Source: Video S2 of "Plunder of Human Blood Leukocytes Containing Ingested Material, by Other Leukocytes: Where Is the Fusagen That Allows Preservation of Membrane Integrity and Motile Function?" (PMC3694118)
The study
The authors feed zymosan (yeast cell-wall particles) to human blood monocytes or neutrophils (PMN), add further leukocytes from the same donor, and film the living cells by phase-contrast time-lapse videomicroscopy.

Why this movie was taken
It follows one zymosan-loaded monocyte in the presence of PMN. Monocytes were given zymosan in 100% autologous plasma for 1 h and washed, then autologous PMN were added. The cells are in a sealed preparation on a plastic slide, on a stage warmed to 33°C (40× objective). Single grey-scale panel, no fluorescent markers. Zymosan appears as round, 3–4 µm particles with punctate black centres. At the start the monocyte of interest, just right of centre, contains 6 zymosan; a deformed (trapped) erythrocyte lies at its 12 o'clock. The printed clock runs from 13h:32m:46s to 14h:34m:53s, about 62 min; playback is about 15× real time. No scale bar.

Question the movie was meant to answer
How do the PMN and the zymosan-loaded monocyte behave towards each other over time, and what becomes of the monocyte and its ingested particles?

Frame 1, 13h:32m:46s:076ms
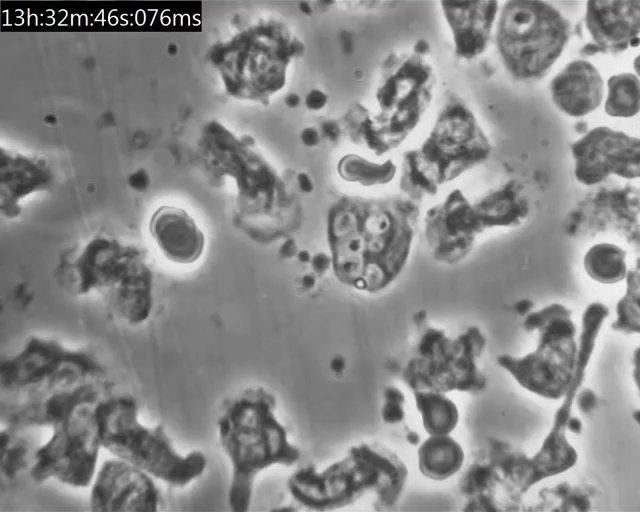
The system is a small inflammatory community of human blood cells: one monocyte that has already fed, and motile neutrophils (PMN) that can sense and reach it. Plasma normally coats zymosan with complement fragments and some antibody. Monocytes then bind it through complement receptor 3, Fc receptors and dectin-1, and actin draws each particle into a phagosome, which matures by fusing with lysosomes. PMN crawl by pushing out actin-rich fronts and retracting a contractile rear, steering toward cues such as C5a and leukotriene B4. The experiment asks whether PMN ignore a loaded monocyte or are drawn to it, and whether it keeps its particles.

At the start the monocyte looks intact: its border is continuous, and the pale, round zymosan with dark centres sit in its cytoplasm, presumably within phagosomes. It is compact and shows no obvious leading edge, although one frame cannot show whether it is moving. Many neighbouring leukocytes, probably mostly PMN, are elongated or ruffled, and one at lower right trails a long, thin process, all shapes of adherent, actively crawling cells. Several lie close to the monocyte beyond the trapped erythrocyte and along its right flank, but none clearly engages it yet. The small dark bodies nearby are probably platelets.

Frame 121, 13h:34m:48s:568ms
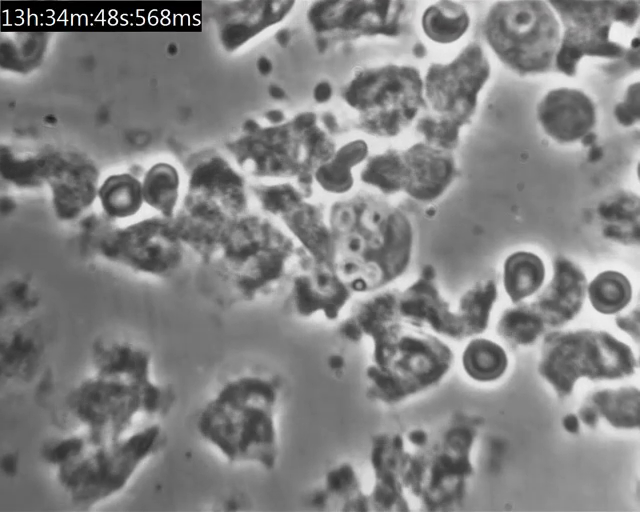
The PMN are now gathering at the monocyte, while the monocyte stays put and keeps its meal. Within about two minutes, PMN contact it from above and along its right flank. The right-flank cell then slides down and off, while others come in from the left, and one wedges its narrow body flat against the left border as another touches the lower pole. These contacts form and break within tens of seconds, so the PMN are probing rather than engulfing. Their rapid shape changes, and the retraction of the long process seen earlier, fit actin-driven fronts and contracting rears.

Cells now crowd the left side while the right flank has cleared. That could reflect a local attractant such as C5a or leukotriene B4, with PMN relaying the signal to each other, but chance encounters in a crowded field are not excluded. The monocyte's outline is continuous and its zymosan remain inside. The trapped erythrocyte is shoved about and bent passively by passing PMN.

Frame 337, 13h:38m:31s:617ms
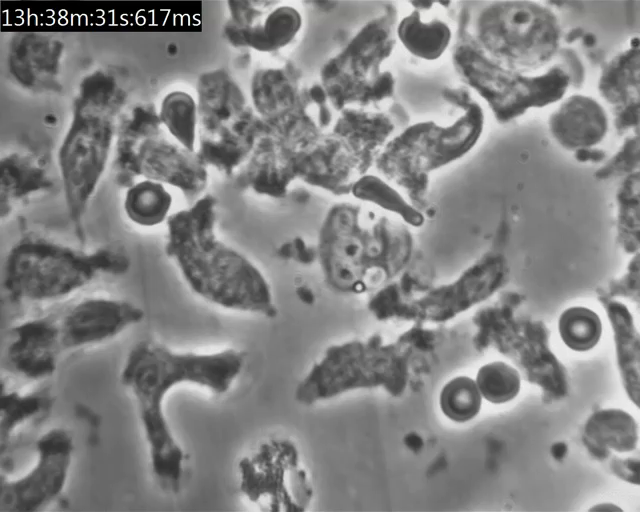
The PMN come to the monocyte in bouts rather than building up on it. They first press against its upper, left and then right borders, but within about two minutes they pull away. One slides along its lower pole, and by 13h:37m:55s no PMN touches it. A new approach follows: PMN crowd together just above it, and one on the right turns its broad front to the monocyte's lower right, dragging a thin tail, probably a uropod still stuck to the plastic.

This departure weakens my earlier hint of a steady attractant. A pulsed or fading signal, such as leukotriene B4 relayed between PMN, or receptor desensitisation could explain it, as could random traffic.

What appears to be the trapped erythrocyte rounds up once the PMN leave, then is squeezed long again against the monocyte's upper border as they return, so its membrane skeleton is still elastic. The monocyte stays in place with its zymosan inside; its upper edge now looks indented, perhaps by this pressure, with no sign of rupture.

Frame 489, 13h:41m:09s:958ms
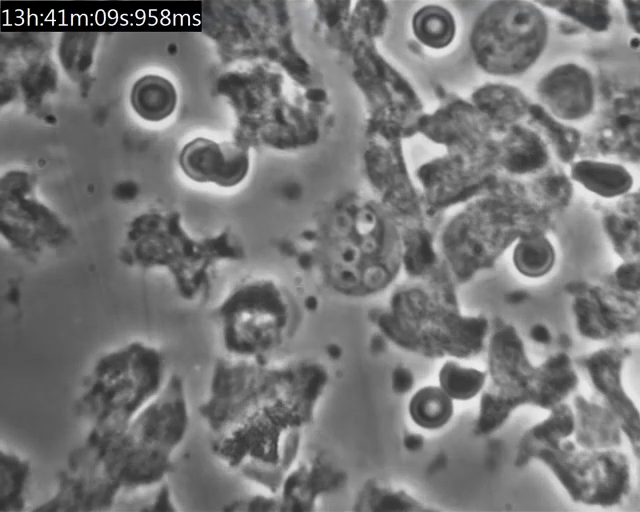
The PMN return in a larger bout, and the monocyte withstands it with its meal intact. Within 90 s they press on its left and right borders and then its upper edge, and by 13h:40m:12s they nearly ring it. They then peel off the left side within half a minute, and now lie mainly along its right flank. This repeat encounter strengthens the case for intermittent recruitment, probably through short-lived cues such as leukotriene B4 relayed between PMN, though crowding could still contribute. The PMN also converge on the dark, granular clump below, so the monocyte is not their only target.

The contacts remain reversible, with no PMN visibly engulfing the monocyte or removing a zymosan; all six are still discernible inside. A refractile bead much smaller than a zymosan, which had sat on the monocyte's lower margin from the start, is lost near 13h:40m:45s while PMN work at that pole. They may have brushed or picked it off, but where it went cannot be seen. The monocyte's upper indentation has smoothed out, so it was probably elastic deformation by its neighbours rather than injury. The trapped erythrocyte appears to have been pushed out from 12 o'clock toward the right, where probably the same cell has regained a round outline.

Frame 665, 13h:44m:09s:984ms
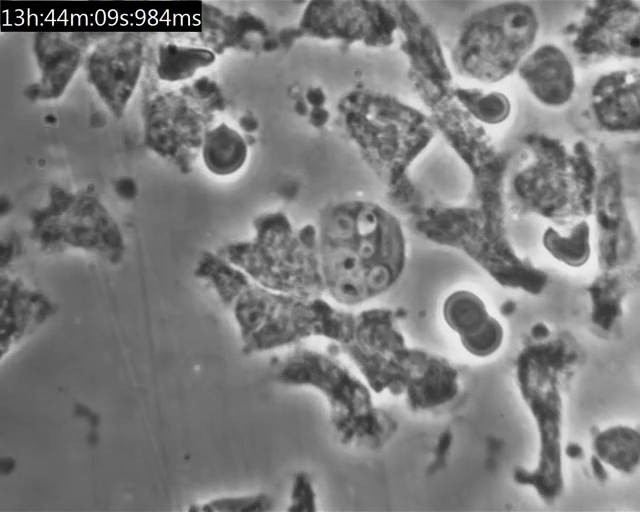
The PMN now keep the monocyte under almost continuous contact, though the cells' positions keep changing. They slide off its right flank, press on its left and lower borders, and by 13h:42m:36s one or more spread thinly around its left and upper sides like a cup. That cup breaks up within about a minute. An elongated PMN from the right meanwhile reaches the monocyte broad front first, trailing a narrow rear, and moves on to its lower border. Such polarised approaches, with rapid replacement of departing cells, favour a local attractant over crowding alone and modify my picture of separate bouts. Complement fragments or leukotriene B4 could be the cue, but neither is seen here.

The monocyte keeps its six zymosan, and its margin is rounder and crisper, perhaps from cortical tension or loosened adhesion; I see no rupture. The cup resembles attempted engulfment, but its quick release suggests the PMN cannot yet grip or enclose so large a living cell. The competing granular clump has been moved away below, probably dragged by PMN.

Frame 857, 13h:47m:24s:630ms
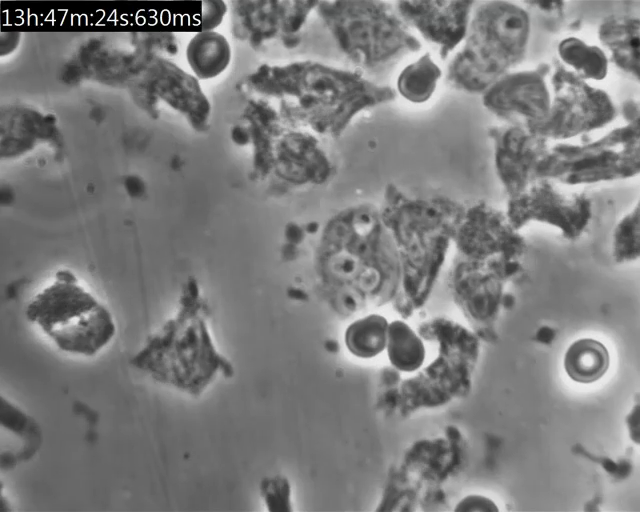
The PMN keep replacing one another at the monocyte, and their contact shifts from its left side to its right. The cup-like PMN on the left lets go by about 13h:45m:14s. Others stream down from a cluster above to reach the upper right border, and by 13h:46m:55s one lies broadly along the right flank. More PMN crowd in behind it from the right and below, while those on the left stand clear. This turnover still fits short-range recruitment, perhaps PMN relaying leukotriene B4 to each other, since a steady cue from the monocyte alone would be expected to draw cells from all sides.

The monocyte holds its place and its roughly six zymosan. Its margin has lost the crisp, rounded look and is now paler and more irregular, so it has probably flattened again. The earlier rounding was therefore reversible and not a sign of detachment or death.

Two stacked erythrocytes separate as PMN arrive at the lower right and end up beneath the monocyte, one indented beside a curved PMN, probably pushed passively.

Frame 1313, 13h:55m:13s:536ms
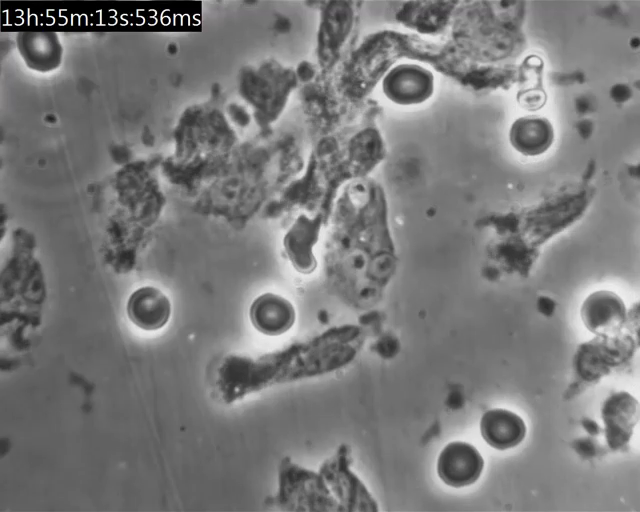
The PMN keep visiting the monocyte but still do not stay or break it open. Contact passes from its right flank to its left and lower borders by 13h:48m:43s, then to its upper borders, its top and lower right, and now its upper end. One PMN at its lower right trails a long, thin rear process at 13h:54m:01s, then that flank is clear a minute later. Because every side is visited in turn, a cue from the monocyte itself is more plausible than I allowed in my last note, although PMN relay or chance traffic could produce the same pattern.

The monocyte stays anchored but narrows into an elongated shape, probably through changed adhesion or cortical tension, perhaps with pressure from PMN. Its border is continuous, and the recognisable zymosan remain inside, merely rearranged. A pale, flat, granular cell above, perhaps another monocyte, also has PMN around it, so attention is shared; unlike the anchored monocyte it creeps round from above to the upper left. An erythrocyte is now squeezed long against the monocyte's left border.

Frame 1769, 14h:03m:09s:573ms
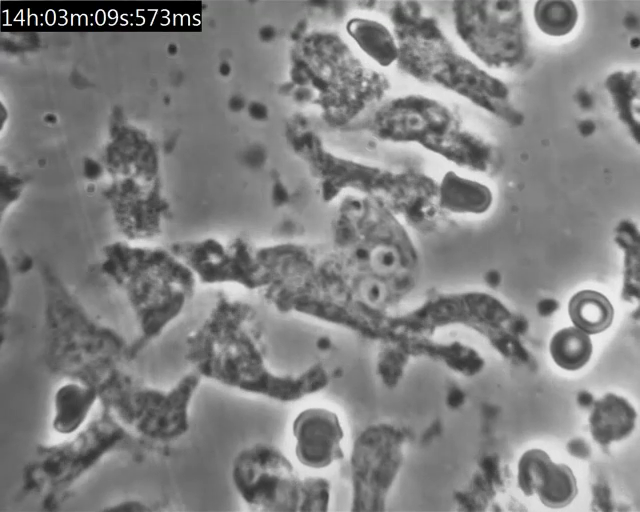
The PMN now hold on to one side of the monocyte, so contact there is more sustained than in the earlier bouts. They first work along its top, right flank and lower left. From 13h:57m:52s its left side is occupied in every view, with broad PMN bodies pressed against or over it, while its right flank clears, is briefly crowded near 13h:59m and again near 14h:02m:30s, then clears once more. This modifies my last note that PMN do not stay, although individual cells still come and go. Stronger integrin adhesion, or PMN recruiting each other with leukotriene B4, could explain it; neither is visible here.

The monocyte bulges away from this mass, its right margin convex and continuous. Its left border is hidden where cells overlap, so a local breach there cannot be excluded. All six zymosan can still be followed: four keep distinct dark centres, while one at the upper left and one near the lower right margin are faint. Two in the lower half now show brighter halos around their dark centres, perhaps through altered cell thickness or phagosome contents, or merely focus. No particle is seen passing to a PMN.

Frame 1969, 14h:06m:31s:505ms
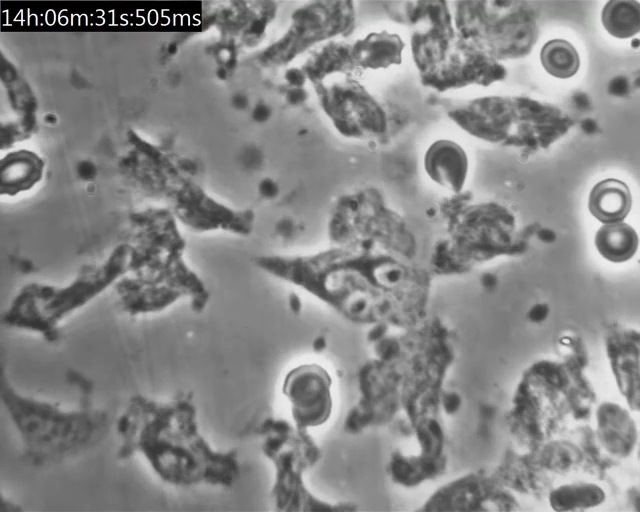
One PMN now seems to have fastened onto the particle-bearing half of the monocyte while its companions disperse. The lingering mass on the left thins within about a minute, leaving an elongated cell whose narrow rear stays attached there. Its body abuts the monocyte's lower half from 14h:04m:14s onward, longer than most earlier contacts. Then, between about 14h:05m:30s and 14h:06m, dense cytoplasm spreads among the lower particles, and granular cytoplasm appears at the monocyte's far right edge. Other PMN brush the top and right flank briefly, and one adjoins the lower pole at the end.

By 14h:06m:31s, dense cytoplasm continuous with that tapered rear wraps one zymosan in a wide, bright space and borders a second with its own pale halo; a third beside them has only a narrow ring, and another pale space holds no clear dark centre. The other three particles lie in a paler lobe that bulges above. So rapid a change fits a PMN spreading over, under or into the lower half, perhaps starting to engulf it and its phagosomes. Mere overlap, or a tail drawn out from the monocyte itself, would look similar, so transfer is not established. The persisting pale spaces make focus alone a weaker explanation for the haloes I noted earlier; phagosome swelling is possible. No free particles appear around the monocyte, so open rupture is unlikely so far.

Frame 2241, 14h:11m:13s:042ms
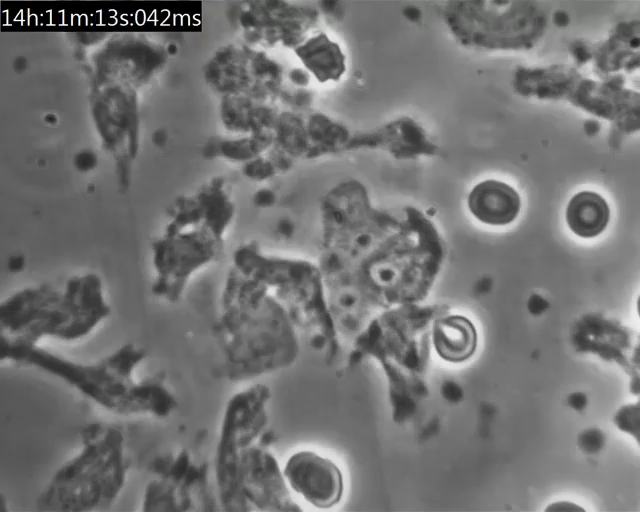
The PMN fastened to the monocyte has now shifted across it rather than leaving, and one zymosan stays boxed in by its dense cytoplasm. Its tapered rear shortens and is gone from the left by 14h:08m:05s, while dense, granular cytoplasm collects on the monocyte's right side and still lies there three minutes later with a thick, dark outer edge. One particle stays in a sharp, pale space within this denser region.

The other particles nearby lose their wide haloes as the dense cytoplasm withdraws, and several dark centres remain in the paler, flatter part of the monocyte. That argues against general phagosome swelling: the haloes probably mark where the PMN covers or grips particles, and its hold on most was reversible. The retained particle may be enclosed by the PMN, perhaps with some monocyte membrane, but it keeps its place beside the other zymosan while the PMN moves, so it is not yet being carried off and overlap remains possible until the cells separate. Other PMN still come and go, and the monocyte shows no open rupture.

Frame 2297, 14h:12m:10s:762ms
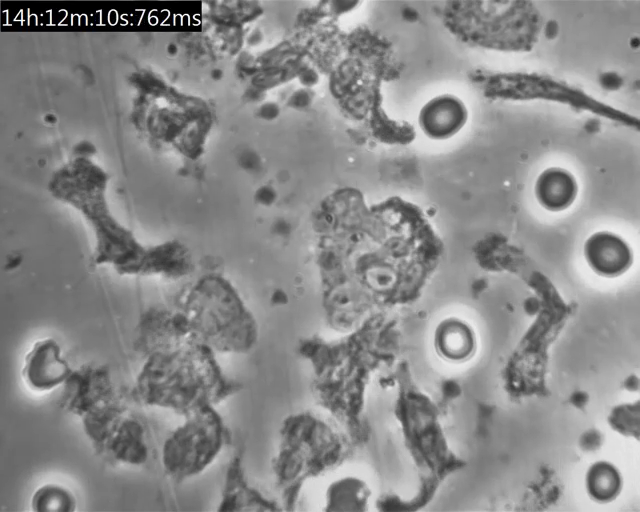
The fastened PMN and the monocyte stay joined while most other PMN leave, so this attachment is much more stable than the brief probing contacts. The dense, granular cytoplasm still caps the monocyte's right side with a thick outer rim. Its rounded, settled shape fits a PMN held by firm adhesion, perhaps partly enclosing the monocyte, rather than one crawling past. Pale vacuole-like spaces lie behind the rim, and the boxed-in zymosan remains in its pale space without moving outward. Neither engulfment nor transfer is therefore settled. A small focus shift sharpens these contents, so I would not read the spaces as newly formed.

Around them, traffic continues. One PMN stretches away downward from the lower pole, while another leaves the pale cell on the left, slides along the monocyte's lower left border and takes over that pole. From the right, a PMN swings its broad front toward the monocyte but has not reached it. Such replacement still fits local attraction. I see no rupture or free zymosan.

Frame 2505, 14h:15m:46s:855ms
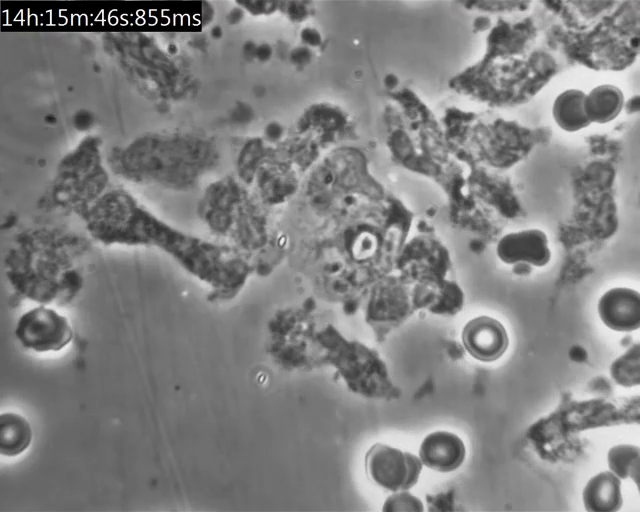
The attached PMN now closes tightly round one zymosan while its hold on the monocyte's right side shrinks. The broad, dense cap becomes angular by 14h:13m:58s. It then narrows to a dark wedge, while a thick dark collar closes around the particle, whose pale space sharpens. This fits PMN cytoplasm contracting around one phagosome, perhaps to pull it away with some monocyte membrane. The collar could instead be monocyte cytoplasm condensed by pulling, and transfer is unproven because the particle is still within the joined cells.

The other dark centres keep their places. From about 14h:15m:25s a thin, finely granular sheet lies beyond the monocyte's previous left border and the lower lobe's outline fades on that side. A flat lamella of the attached PMN reaching under the lobe, active spreading of the monocyte, or a weakened or leaking cortex could each look like this, so a local breach cannot be excluded.

Recruitment intensifies: PMN work along its left and lower borders, then one lies along the right flank at 14h:15m:10s and bunches at the lower right, while others press on the upper left. The small refractile bodies near the left border arrived from below, at least one at the rear of a PMN, so they are not evidence of zymosan release.

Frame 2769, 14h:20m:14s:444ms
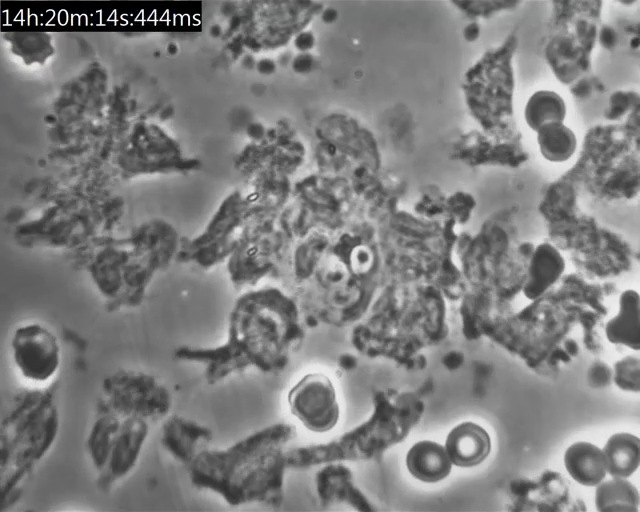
The monocyte now seems to be parted in two, with its lower particles left in a PMN-like body. From about 14h:16m:30s a pale band opens across its waist, and by 14h:17m–14h:19m it is roughly 2 µm wide. Above it the pale lobe holds three particles: two with dark centres and a faint, soft-edged one. Below, a body with a dark, smooth upper border encloses the other three, two of which have regained haloes, so the PMN holds this group and not just one zymosan. The distance between the particles facing each other across the band grows from about 9 to 15 µm, scaled to erythrocyte size. PMN adhesion and actomyosin contraction probably supplied the pull, but cells crowding both sides could hide a remaining bridge.

As the band opens, the lower lobe loses its own rounded outline, and a curved, nucleus-like lobe slides out of the dark cytoplasm to its upper left, which supports a PMN there. The monocyte cytoplasm around these particles was probably taken up with them or ruptured locally; neither is resolved.

From about 14h:19m another PMN pushes into the band from the left, so by 14h:20m:14s granular cytoplasm again fills the waist. PMN converge from both sides, several streaming in from the right. In other work leukotriene B4 drives such neutrophil swarms [PMC9576560]; damage signals from the monocyte could add to it.

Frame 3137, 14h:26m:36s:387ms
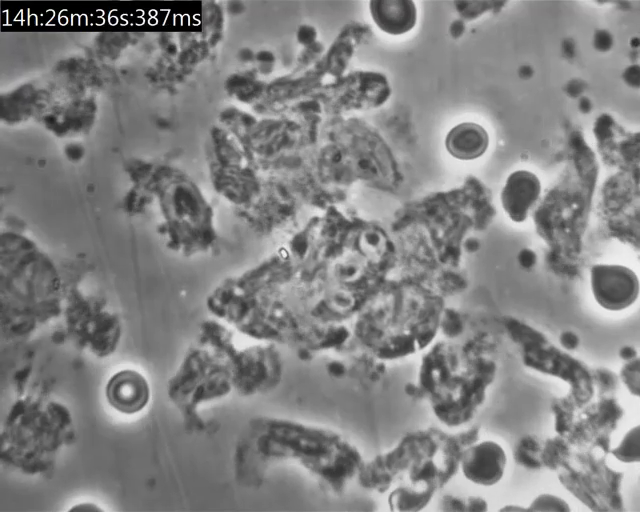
A second PMN now works through the breach between the two parts and then withdraws, leaving them plainly apart. It sits in the waist with dark, nucleus-like lobes, and near 14h:22m it pushes a granular, dark-edged front out along the right flank, where it bridges the upper lobe and the loaded body as a strap. From about 14h:24m this strap narrows and ruffles, and by 14h:26m:07s it has pulled off, leaving clear background between the parts. Its granules and changing dark edge mark it as PMN rather than stretched monocyte. Other PMN cover the right and lower sides near 14h:22m:24s.

The upper lobe hardly changes shape while the strap pulls away. It keeps two dark centres and the faint third particle within a continuous margin, so it is probably closed off rather than openly lysed. With the three haloed zymosan below, all six particles are accounted for. Dark, granular, ruffled cytoplasm gathers over the top of the loaded body from about 14h:23m, which supports PMN holding those three, perhaps inside a monocyte fragment; overlapping cells could still mimic this.

Several PMN then leave to the right, one drawing out a long rear tether from 14h:23m:29s, so the swarm is thinning, although new PMN gather beside the upper lobe.

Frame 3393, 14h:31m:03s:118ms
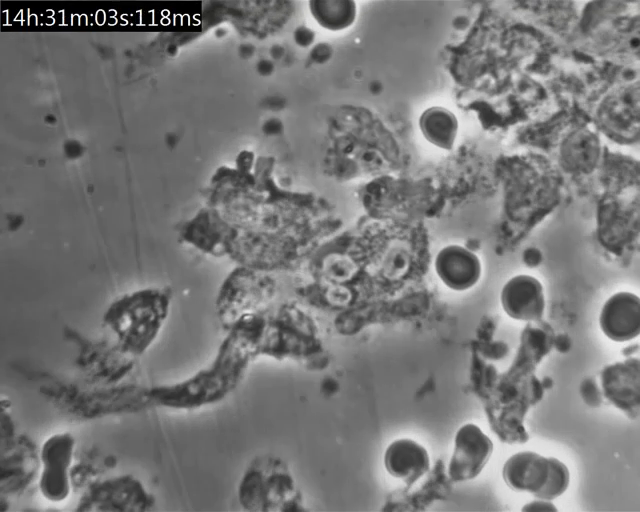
The PMN-like body now spreads out the zymosan it holds. One of the three haloed particles draws away from the other two through this interval, its distance to the nearest one growing by nearly half (about 7 to 10 µm, scaled to erythrocyte size), while the remaining pair stays equally spaced. It comes to lie in granular cytoplasm on the right and the pair in a darker part on the left, with a dark seam between them. Two PMN may be sharing the particles, or one may be rearranging them as it spreads. The tight, bright spaces persist as the particles move apart, supporting enclosure in phagosomes, perhaps still wrapped in monocyte membrane.

The left pole of that body stretches away after 14h:29m:29s and seems to detach without a visible particle, carrying along a refractile speck. It was probably a PMN pulling itself free.

The upper monocyte lobe is smaller but keeps its two dark centres without halos, its faint third particle and a continuous margin, so these probably remain in monocyte cytoplasm. A PMN has pushed in beneath it, while others now gather farther off at upper right, so recruitment here is waning.

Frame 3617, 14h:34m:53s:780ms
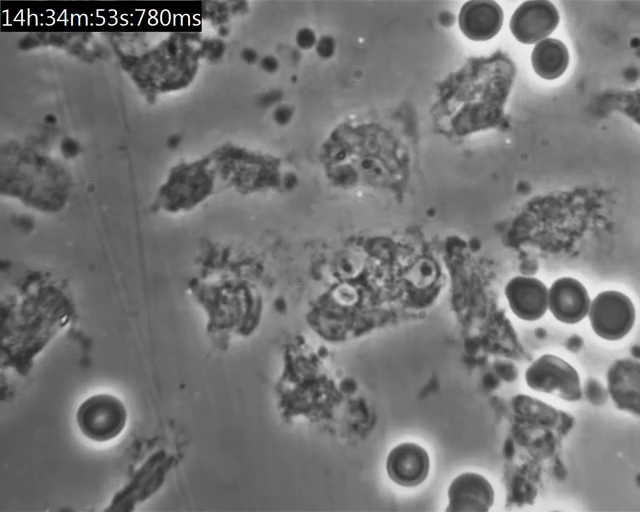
The PMN are now dispersing, and what they leave behind is a divided monocyte with its meal split evenly between two bodies. The PMN wedged beneath the upper lobe withdraws after 14h:33m:34s, so a clear gap again separates that fragment from the loaded body. The fragment rounds up, keeps its two dark-centred particles without halos and a third, fainter one, and has a continuous margin, which favours a closed remnant over a lysed one, though its viability cannot be judged.

Below, three haloed zymosan stay in dark, granular, PMN-like cytoplasm with nucleus-like lobes. The right-hand particle moves farther from the other two, most of all in the last minute or so, but the seam between them is now less distinct, so whether one or two PMN hold them is uncertain. Fine granules lie scattered on the plastic beside the left of this body, perhaps debris or trails of retracted cytoplasm. PMN have probably taken these particles, perhaps with surrounding monocyte cytoplasm, by tearing rather than by waiting for release, but the loaded body has not crawled away, so capture by a motile PMN is not proven.

Most other PMN crawl off in different directions, one on the left carrying the refractile speck. Another moves along the loaded body's right flank. The local attractant has probably faded, or the PMN have become desensitised.

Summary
A monocyte that has ingested zymosan is probed, gripped and eventually pulled apart by motile PMN. Opsonised zymosan is known to enter phagosomes through complement, Fc and dectin-1 receptors, and PMN crawl by actin protrusion and rear contraction.

From 13h:32m to about 13h:55m, PMN touch the monocyte in brief, reversible bouts, and it keeps its six particles, rounding near 13h:44m and then flattening again. From 13h:57m contact lasts longer. At about 14h:05m:30s–14h:06m dense cytoplasm of one probable PMN spreads among the lower particles, and it stays attached. From about 14h:16m:30s a pale band opens across the waist, and by 14h:19m three particles lie above it and three in a PMN-like body below. A swarm then fills the breach; when the PMN wedged there withdraws, clear background separates the parts by 14h:26m. At 14h:34m the pale fragment still keeps three particles, while three lie in PMN-like cytoplasm and most PMN disperse. Adhesion and actomyosin traction probably did the tearing. Attraction by leukotriene B4 or complement fragments is plausible, but no mediator is visible.

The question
Partly answered. PMN approach the monocyte repeatedly, first probing it (13h:34m–13h:55m), then holding it (from about 14h:04m), parting it (about 14h:16m–14h:19m) and swarming over it (about 14h:20m–14h:26m). The monocyte stays largely in place, with no sign of pursuing or escaping PMN. The clear gap at 14h:26m, seen again at 14h:34m, shows the division best. No zymosan is spilled, but the lower lobe loses its outline near 14h:16m–14h:17m, so local rupture there is not excluded.

All six particles can be followed: three stay in the pale fragment, one of them faint, and three probably pass to PMN, perhaps inside monocyte cytoplasm. Overlap without labels leaves capture and the number of PMN involved unresolved, and the loaded body does not crawl off before the end; in the companion Video S1, particle-bearing PMN-like cells do separate. One monocyte without a control cannot show that its zymosan load provoked the attack.

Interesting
1. Zymosan in PMN-like cytoplasm has bright halos, whereas those in the pale fragment do not. Halos could mark particles enclosed by PMN, or a changed phagosome. Low to moderate confidence: Video S1 shows similar halos in particle-bearing PMN-like cells, but here the brightest space at the start surrounded a particle that stayed with the monocyte, and monocytes in Video S3 show pale spaces too. Test with monocyte membrane dye, pH-sensitive zymosan and correlative electron microscopy.

2. PMN probed for over 20 minutes before holding on. The monocyte may have gained an "eat-me" signal, or PMN may have become primed. Low confidence, from one cell. Test by tracking many loaded and unloaded monocytes with annexin V, and by blocking the BLT1 leukotriene receptor or CD18.

3. The pale fragment keeps a continuous margin after the tear, suggesting resealing, which would limit leakage of lysosomal contents. Moderate confidence for a persisting fragment, low for viability. Test with a nuclear stain, propidium iodide and a calcium reporter, then follow it longer.

